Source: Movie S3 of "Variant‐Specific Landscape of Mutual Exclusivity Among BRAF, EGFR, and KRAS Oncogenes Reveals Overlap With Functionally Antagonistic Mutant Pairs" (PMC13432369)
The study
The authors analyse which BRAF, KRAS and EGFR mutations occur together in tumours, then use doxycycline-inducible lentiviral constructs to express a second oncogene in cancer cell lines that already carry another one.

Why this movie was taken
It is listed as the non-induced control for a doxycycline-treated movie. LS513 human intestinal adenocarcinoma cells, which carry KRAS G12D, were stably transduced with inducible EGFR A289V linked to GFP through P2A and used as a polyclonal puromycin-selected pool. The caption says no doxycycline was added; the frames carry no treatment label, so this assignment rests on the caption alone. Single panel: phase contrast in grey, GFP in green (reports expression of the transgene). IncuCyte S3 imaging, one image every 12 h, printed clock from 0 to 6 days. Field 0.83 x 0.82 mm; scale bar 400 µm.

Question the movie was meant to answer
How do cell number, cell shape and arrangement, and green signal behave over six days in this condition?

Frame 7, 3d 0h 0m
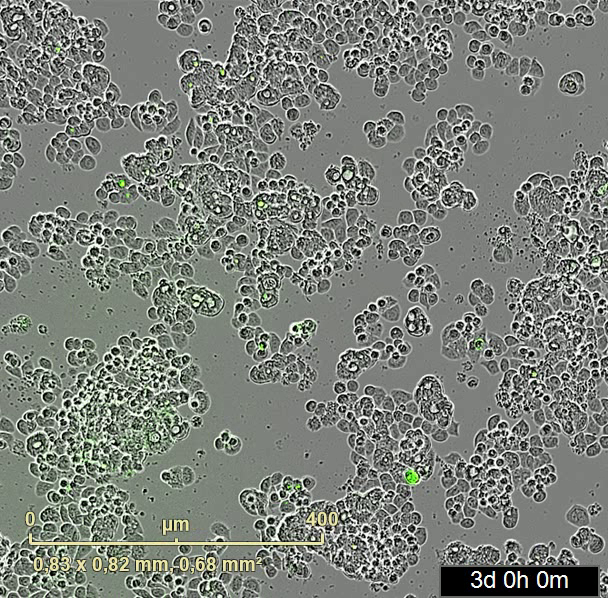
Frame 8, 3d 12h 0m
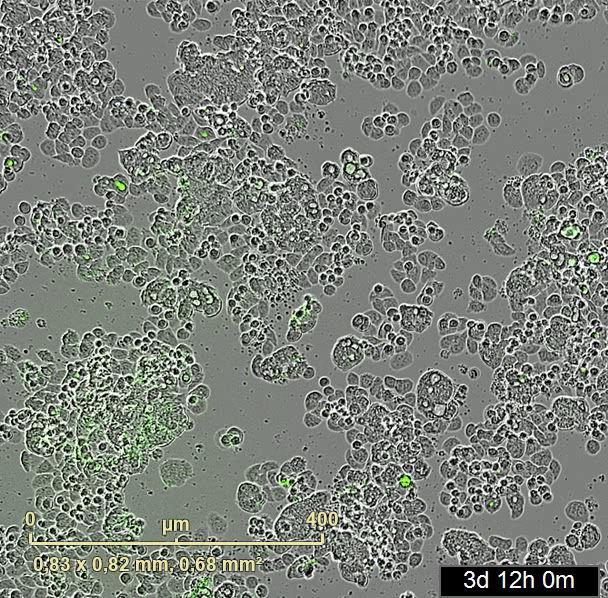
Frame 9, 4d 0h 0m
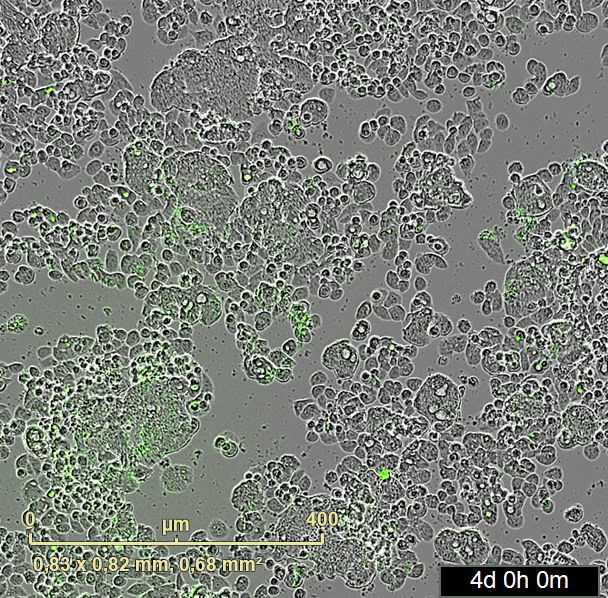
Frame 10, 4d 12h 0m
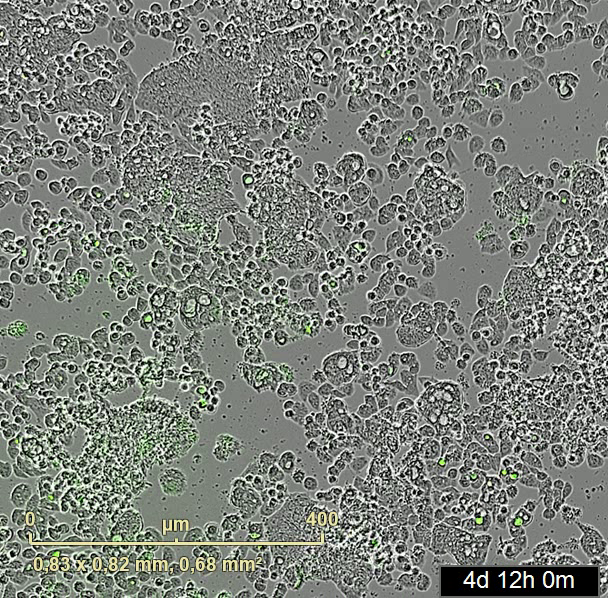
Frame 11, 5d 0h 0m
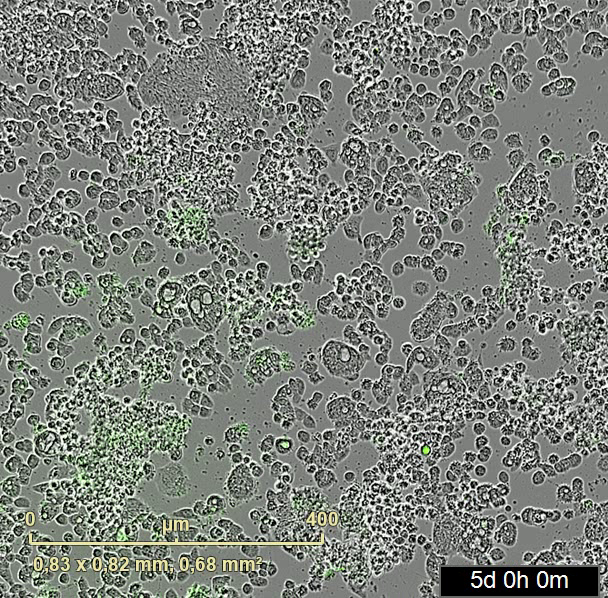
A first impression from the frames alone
Border-less smooth domains arise in several colonies in the same window and then disappear: compacted sheets, fluid domes or fused cells?. Seen: sharply bounded, finely textured areas without visible cell borders form inside beaded colonies at 3.5-4 d, reach roughly 150 by 90 µm in the upper colony, and are later lost. The lower-left one is granular by 4.5 d while the upper one lasts past 5 d. Established: intestinal carcinoma epithelia can polarise, and transporting epithelia can lift into fluid-filled domes. Inference: tight-junction maturation with compaction is the simplest reading, but a dome, a mucus-covered sheet or fused cells could also hide borders. A brief epithelial differentiation state in KRAS-mutant cells before collapse is not mentioned in the background.

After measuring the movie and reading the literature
Colon-cancer clumps smooth into sheets, then break up
In two movies of one intestinal cancer cell line, beaded clumps of cells turn from about day 3.5 into smooth-edged areas with no visible cell borders; all six followed in the crowded untreated field are gone by day 6, while all four followed in the sparser treated field remain, and what hides the borders is untested.

What hides the cell borders cannot be decided from these movies: there is no membrane, nuclear, junction, mucin or height information. What is seen is narrower.

In Movie S3, beaded LS513 colonies develop sharply bounded, finely grained areas without visible borders. Six were followed. The upper one reaches about 152-167 by 80-99 µm. A texture detector finds none through day 3, then 7,221, 18,997, 38,772 and 15,189 µm2 at days 3.5 to 5, then none. The day 4.5 peak survives three cut-offs, though the loosest also gives small areas at days 2.5-3 and 5.5. The detector was tuned by eye, misses domains in S4 and fires once on confluent PC-9 cells, so the eye counts carry the claim. Simulated blur and stacked bead layers did not produce detections, but blur itself works against detection, so this is weak evidence.

The doxycycline-treated LS513 movie shows similar structures; four were followed. Across both movies, 10 of 10 arise from beaded or clustered cells, but separate clusters visibly join in only 4 of 10. At least one S4 domain is mostly GFP-negative, and only about a quarter of this pool responds to doxycycline, so induction is not required.

The reader's brief state is contradicted by S4, where 4 of 4 remain at day 6. In S3, 0 of 6 remain, as most cells round up and heap. This points to colony breakdown; crowding or spent medium is a guess, because density and doxycycline differ together and each condition has one field. The shared window is loose: small smooth clusters appear earlier, and losses range from about day 4.5 to after day 5.5.

My reading, about 70%, is ordinary compaction of epithelial clusters into closely joined sheets or bodies. Against a simple flat sheet, two of four S4 examples have thick smooth outlines. In one joined green pair, GFP spreads and dims, but its sum falls 18% by day 6, so thinning is not proven; uneven GFP after joining weakly opposes complete fusion. Domes and fusion each remain near 10%.

The passages and figures read, including Fig 5, S3 and S4, do not describe this. The nearest opened paper has RCM-1 colorectal cells turning unorganised masses into fluid-filled domes. Only the LS513 time course, lost in one field and kept in another, is left as new. This is a modest case of familiar epithelial behaviour.

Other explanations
1. Cell fusion, about 10%. For: no borders, GFP continuous across the S4 join. Against: GFP still uneven, with a dim wedge, at frames 12-13, over 24 h after joining (1 domain tested); thickness could also cause this. Nuclei not visible.
2. Fluid domes or cyst-like bodies, about 10%. For: colon cancer lines form domes; thick smooth outlines with inclusions in 2 of 4 S4 domains. Against: S3 domains stay sharp in the focal plane of their neighbours and border bare plastic rather than lifting from a confluent layer. No height data.
3. Mucus cover or stacked unpolarised cells, about 8%. For: inclusions could be mucin. Against: simulated blur and stacking give no detections, but these nulls are weak.
4. Display or splice artefact, about 2%. Against: followed over successive frames in 10 domains and two movies; the odd 8-9 registration value is a mismatch, since the field visibly stays put.
5. Leaky EGFR A289V: green excess 2.0 in upper domain, no more than beads (2.2), but 16.4 in lower-left, within an unevenly green background (6.8); uninduced EGFR mRNA is near baseline in Fig S3D. Not needed, not excluded.

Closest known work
Nearest opened: PMC7714076: RCM-1 colorectal cancer cells turn an unorganised cell mass into domes, spontaneously or with compounds. Same: ordered structure from a disordered colon-cancer mass. Differs: fluid-filled domes, another line. Left as new: only the LS513 time course, in two fields, with the structures lost in one and kept in the other.
PMC5302973 (opened): LS513 GFP controls keep epithelial features and Twist1 lowers E-cadherin; no smooth domains described in passages read.
PMC2363033 (opened): HCA-7 and Caco-2 polarise on filters and grow flat on plastic; cites Kirkland 1985 on HCA-7 domes (not read).
PMC10690596 (opened): MDCK domes in about 3 days; different cell and substrate.
PMC5773514 (abstract only): adhesion molecules and colon cancer spheroid integration.
Eight searches found no LS513 description of this transition.

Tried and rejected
Local-SD detector marked gaps and flat cells, not domains: discarded. Spectral period overlapped between classes. Blur and stacking nulls gave 0 but are weak. PC-9 S1 control gave one false detection, so cross-line specificity is not claimed. GFP sum is not conserved, so thinning is not claimed as shown. Whole-frame registration failed at frames 8-9. Inherent transience rejected: 4 of 4 S4 domains persist. Merging as the general route rejected: seen in 4 of 10.

